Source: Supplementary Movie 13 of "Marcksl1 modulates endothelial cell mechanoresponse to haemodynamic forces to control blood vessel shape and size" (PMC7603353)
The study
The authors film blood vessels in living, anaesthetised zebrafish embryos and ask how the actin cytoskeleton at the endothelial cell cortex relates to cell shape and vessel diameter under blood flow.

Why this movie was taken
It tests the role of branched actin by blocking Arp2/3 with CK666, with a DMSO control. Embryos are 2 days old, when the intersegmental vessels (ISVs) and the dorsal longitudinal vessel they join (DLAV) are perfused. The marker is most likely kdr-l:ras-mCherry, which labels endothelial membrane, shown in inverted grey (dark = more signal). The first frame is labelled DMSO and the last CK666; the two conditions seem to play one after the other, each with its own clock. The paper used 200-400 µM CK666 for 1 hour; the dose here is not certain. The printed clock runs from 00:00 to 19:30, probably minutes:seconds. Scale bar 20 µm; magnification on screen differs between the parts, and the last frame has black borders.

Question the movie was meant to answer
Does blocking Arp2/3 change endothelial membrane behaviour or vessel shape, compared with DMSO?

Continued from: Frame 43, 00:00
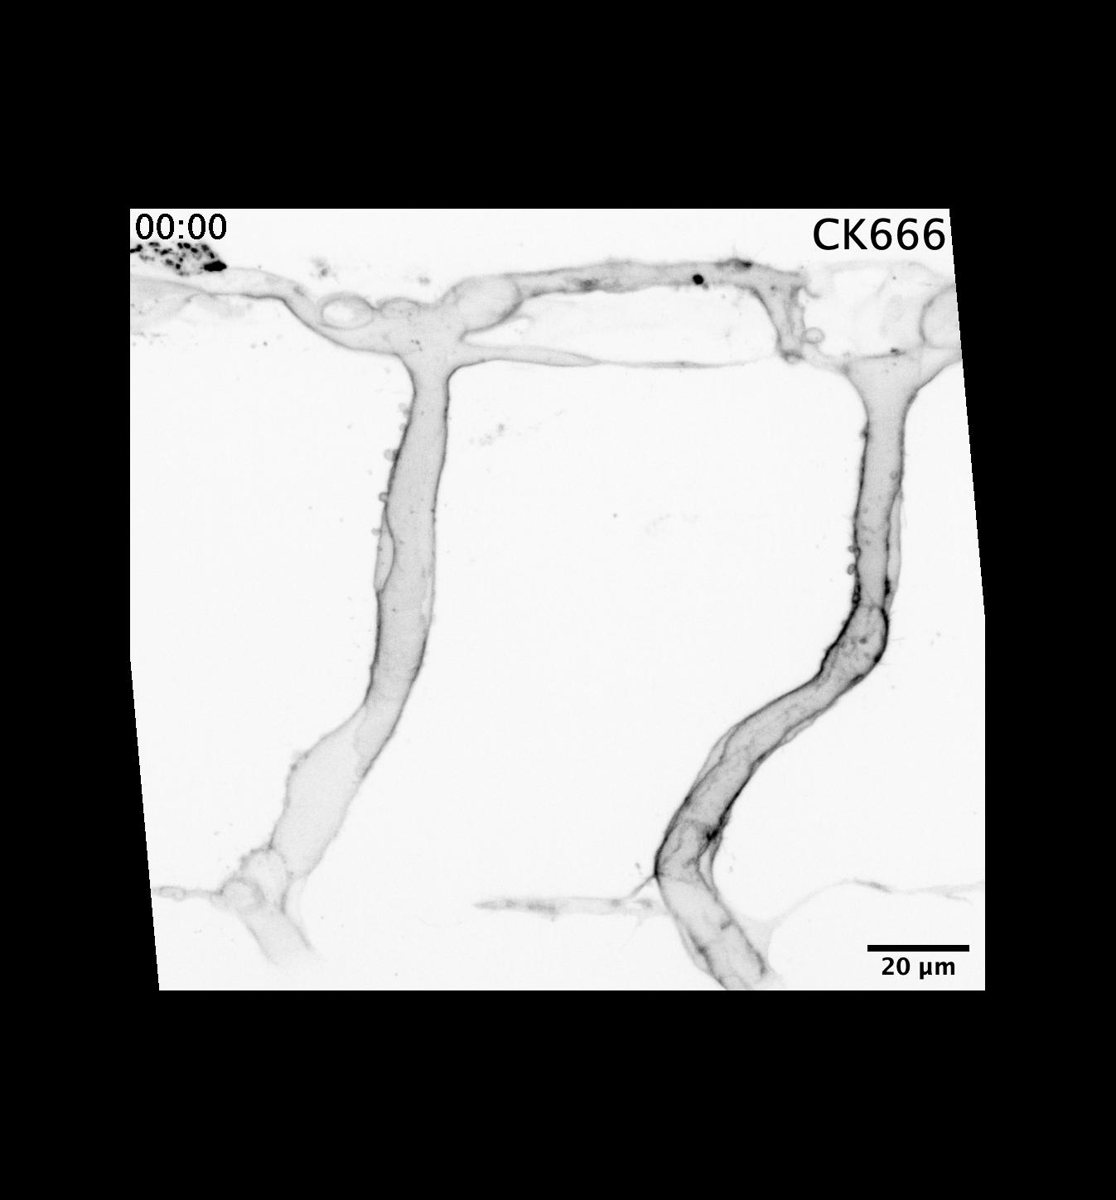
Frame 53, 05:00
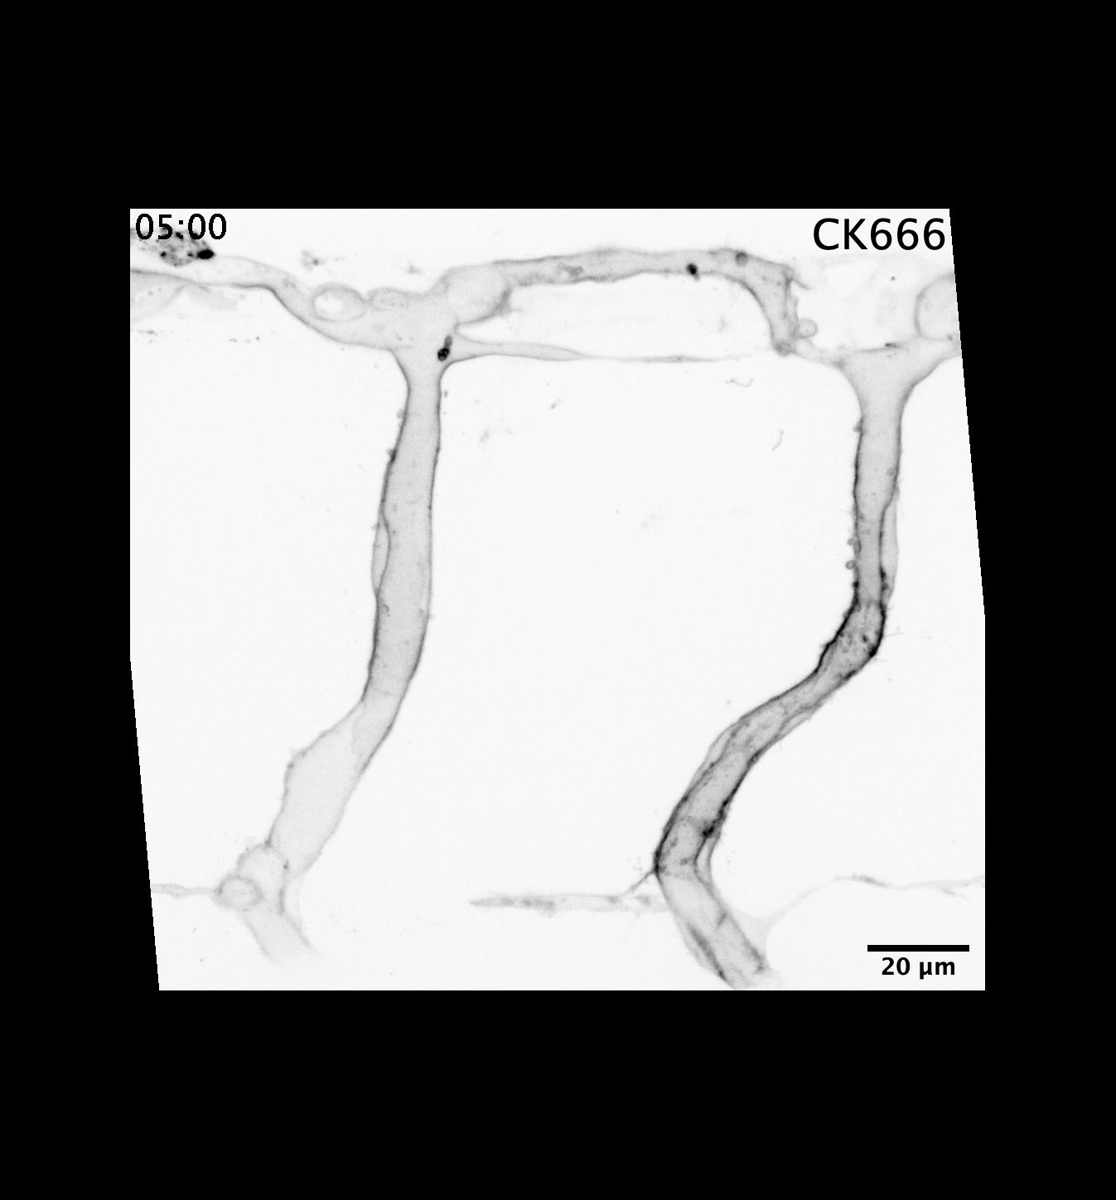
Under CK666, the ISV lumens narrow briefly, one vessel after the other, and endothelial membrane buds out as this happens. At 03:30 one ISV carries only a few buds; at 04:00 its upper lumen falls from about 9 to 7 µm and small rounded buds line both sides; by 04:30 to 05:00 width has recovered and most buds are gone. At 05:00 the neighbouring ISV narrows in turn, from about 6 to 4.5 µm, with a slightly rougher wall. In both, the lumen wall moves inward further than the outer membrane, so a lens-shaped pocket between them, probably a thick cell body, widens: the lumen itself is collapsing.

A change within half a minute along a vessel fits a loss of internal pressure or a contraction. In other zebrafish vessels, single-cell tubes with intermittent flow collapse and reopen in rapid succession (PMC4401649). The buds could be surplus membrane buckling outward, or blebs where weakened cortex lets go and then reassembles. Several buds persist throughout, so they may be stalled blebs or attached fragments. A strongly marked body lodges at the ISV-DLAV junction by 01:30, possibly debris carried by flow, since a streak appears in the lumen then. The side process barely moves, unlike the active DMSO branch, but one embryo cannot establish a drug effect.

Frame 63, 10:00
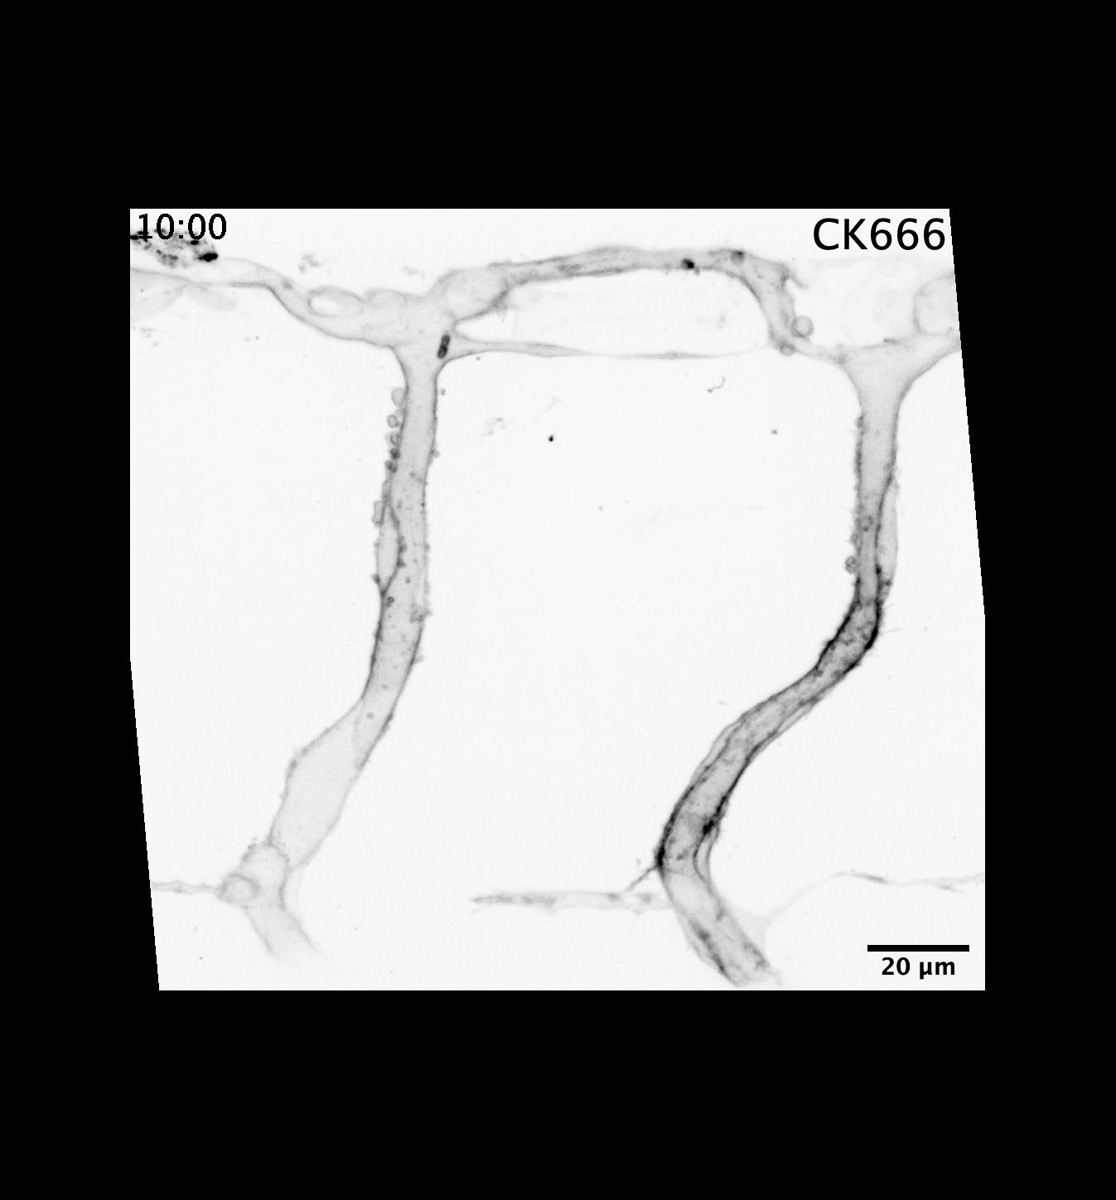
Under CK666, both ISVs narrow a second time, and the state now lasts. The neighbouring ISV reopens by 06:00, then narrows at 07:30 from nearly 6 to about 4 µm and its wall roughens. The first ISV follows at 08:30: its upper lumen drops from about 8.5 to 6.5 µm, and beside its lens-shaped pocket from 8.7 to 5 µm, while buds cover both sides. By 10:00 a row of buds up to about 2 µm stands out on its upper wall. The DLAV starts to narrow at 10:00 as well, and its thin strand becomes thinner still.

Each vessel changes in one half-minute step, but at a different time. That fits local loss of inflation passing through the network, or separate contractions, better than one embryo-wide fall in pressure. Budding again accompanies narrowing, so surplus membrane buckling outward now seems at least as likely as a pressure surge; contraction could also drive true blebs. A dense body sits in the neighbouring lumen only at 06:30, so something probably passed through, but its role is unknown.

The faintly marked lower segment of the budding ISV loses only about half a micrometre and stays mostly smooth, suggesting cell or regional differences. The side process still barely moves.

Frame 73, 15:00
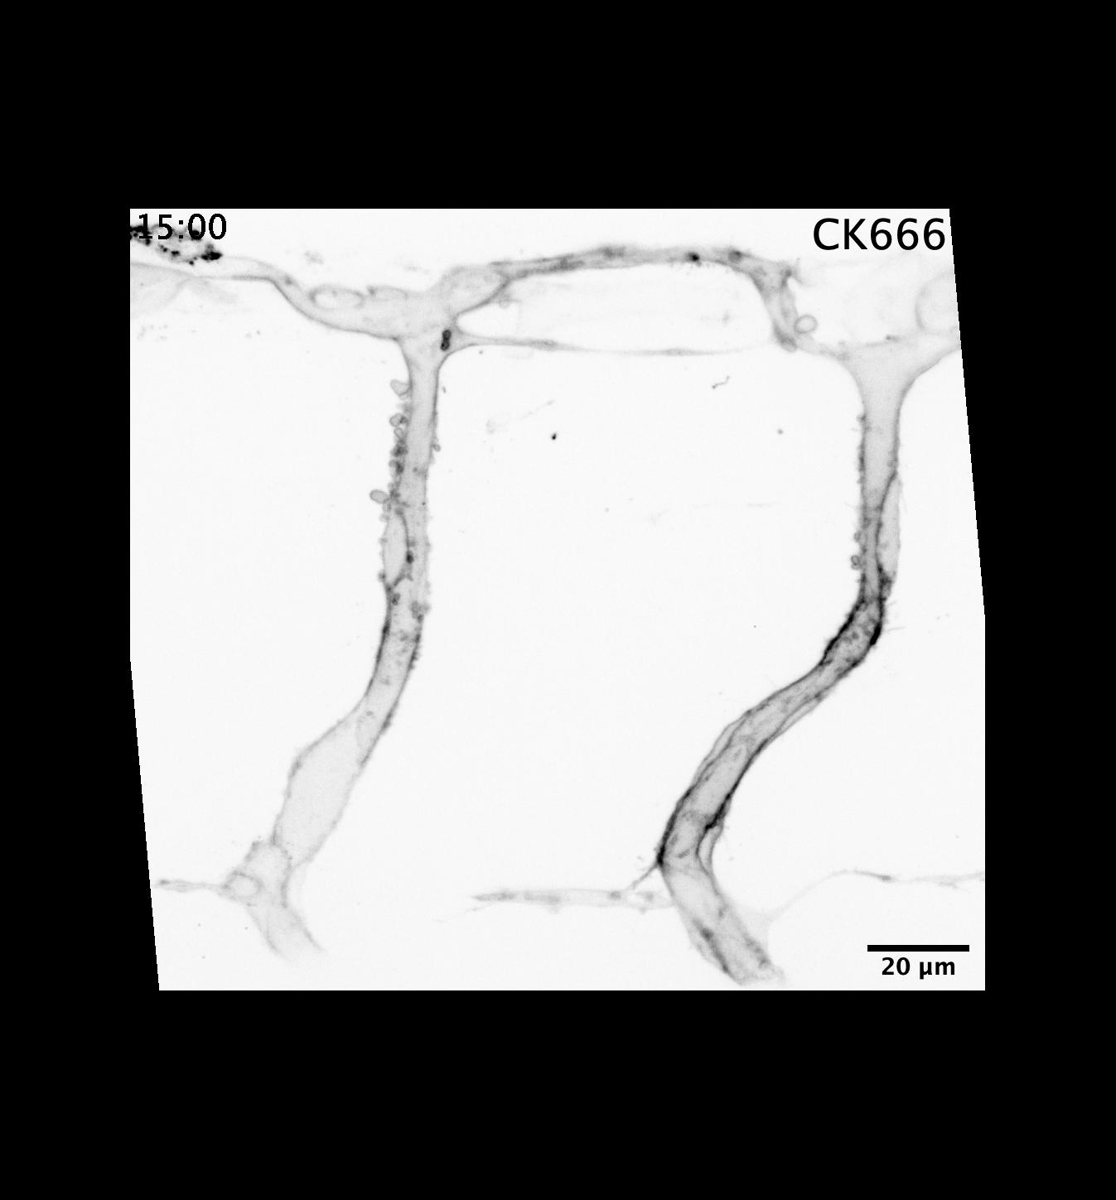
Under CK666, the vessels go on deflating slowly after their sudden narrowing. In the budding ISV the upper lumen falls from about 6 to 5 µm, and beside the lens-shaped pocket to little more than 3 µm, while buds crowd more densely along one wall. The neighbouring ISV shrinks to about 2.5 µm at its narrowest, and the DLAV, which began to narrow at 10:00, becomes thin and wrinkled. Narrowing is therefore shared by much of this network. One rounded bud, about 3 µm across and seemingly on a short stalk, appears by 11:00 and is still there at 15:00. In other cells, a bleb usually retracts within a minute or two as actin and myosin refill it, so these are probably stalled blebs or stable folds.

Persistence alongside narrowing favours surplus membrane: as a tube shrinks, its wall needs less area, and buds could hold the excess. Falling luminal pressure or cell contraction could drive this, and the dense body still lodged at the ISV-DLAV junction might impede flow, although flow is not visible. The faintly marked lower segment stays wide, so resistance to narrowing differs locally. The side process keeps its length, but a faint, thin filopodium now leaves its tip, so unbranched protrusions are not abolished.

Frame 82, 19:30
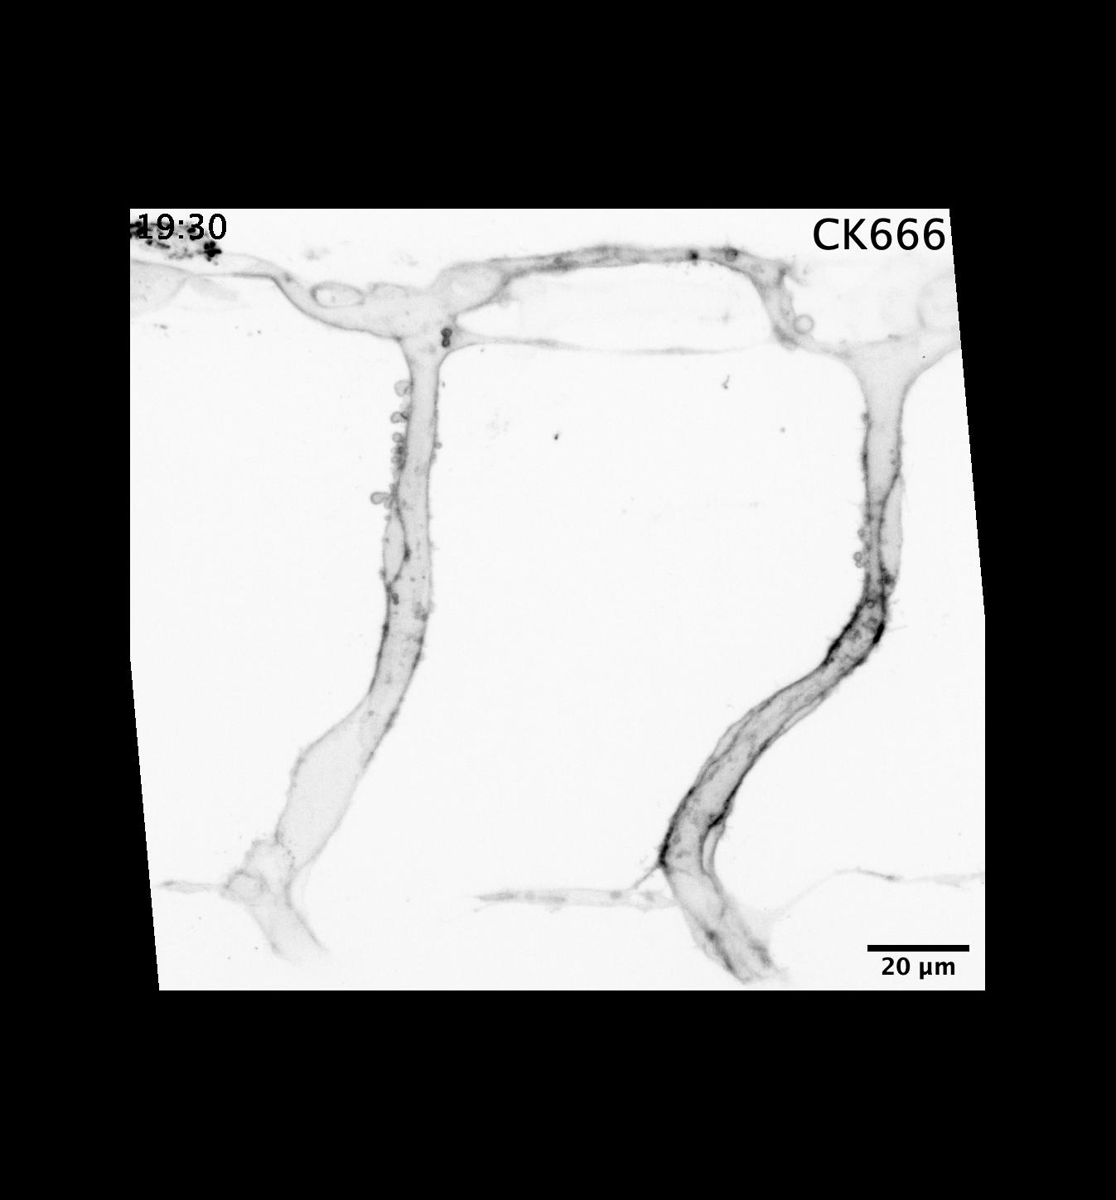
Under CK666, the budding ISV partly reopens, and its endothelial cells lose their fine buds as it does. Between 15:30 and 16:00 the lumen beside the lens-shaped pocket widens from about 3.4 to 4.4 µm and the upper lumen from about 5 to 5.5 µm, while most of the smallest buds and spots on the wall vanish in the same half minute. The tube then stays at that width, still well below its starting size. Wall smoothing together with reopening strengthens the view that the fine buds are surplus membrane, drawn back into the wall when the lumen stretches it; cells retracting true blebs at the same moment cannot be excluded. A row of separate, rounded buds on one side, including the stalked one, remains. These, like the ones on the other ISV and DLAV, behave as stalled blebs or attached fragments.

The neighbouring ISV and DLAV do not visibly reopen, and the dense body at the ISV-DLAV junction remains lodged. The side process keeps its length, with only a faint filopodium of several micrometres at its tip. Overall, the CK666 cells show more buds, less protrusive growth and narrower, unstable lumens than DMSO. This fits branched actin supporting the cortex, but without matched vessels or visible flow, pressure and embryo differences remain possible.

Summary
Perfused endothelial tubes balance outward blood pressure against the actin-myosin cortex beneath their membranes, while the same cells extend protrusions. In DMSO (00:00 to 19:30), the side-branching ISV remodels continually. Its leading thread meets the neighbouring ISV in projection from about 02:00, lets go by 05:00 and withdraws by 10:00 as a flank filopodium lengthens. The tip probes again by 13:30, pulls back slightly and nears the neighbour once more by 19:00, while the flank filopodium shortens. ISV widths stay nearly constant and one DLAV segment widens slowly, so protrusions turn over without sudden changes in the tube.

In the CK666 embryo, endothelial cells already carry rounded buds at 00:00. Both ISVs narrow and reopen briefly, one at 04:00 and the other at 05:00, then narrow lastingly at 08:30 and 07:30; the DLAV follows at 10:00. Each step takes half a minute or less, and in the first ISV buds cover the wall each time. Its upper lumen falls from roughly 8 to 5 µm by 15:00. At 16:00 it partly reopens and the finest buds vanish, while larger ones persist, so these probably are stalled blebs, folds or attached fragments. The faintly marked lower segment stays wide, and the side process barely changes length.

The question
Partly. Compared with DMSO, CK666-treated endothelial cells show more rounded membrane buds (00:00, 10:00, 19:30), only short or faint filopodia, and ISV and DLAV lumens that narrow in sudden steps. The DMSO frames at 00:00 and 10:00 show smoother walls, active filopodia and no such steps. This fits Arp2/3-built branched actin helping to hold membrane to the cortex; in cultured epithelial cells, Arp2/3 inhibition weakens that attachment and increases blebbing (PMC4072770). The vessel-shape effect is less certain: there is one embryo per condition, no view before the drug, and no measure of flow or pressure. Less protrusion could also reflect a quieter sprout, since filopodia rest mainly on unbranched actin. Without an actin marker, the movie cannot show cortical loss.

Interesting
In one CK666 ISV, fine buds appear as the lumen narrows (04:00, 08:30) and go as it reopens (04:30, 16:00). Falling pressure or contraction may create surplus membrane that the wall takes back when stretched. The timing is clear, the cause is not. Imaging actin, myosin and blood flow together, or stopping the heart without CK666, would separate these.

Neighbouring CK666 vessels narrow at different times (04:00 and 05:00, 07:30 and 08:30, 10:00), and the lumen wall moves in more than the outer membrane. Persistent buds gather on the same-facing flank of both ISVs, and the faintly marked lower segment hardly narrows. Local flow, cortex or neighbouring tissue may differ. I am fairly sure of the pattern in this embryo; more embryos, a lumen dye and mosaic membrane labels would test it.

In DMSO, protrusions may compete for actin or membrane: the flank filopodium grows as the tip withdraws (05:00 to 10:00) and shortens as the tip finally advances (17:00 to 19:00). But it holds its length while the tip grows by 13:30, and both shorten from 15:00 to 17:00, so confidence is very low. Tracking many branches, or ablating one filopodium and watching the other, would test it.

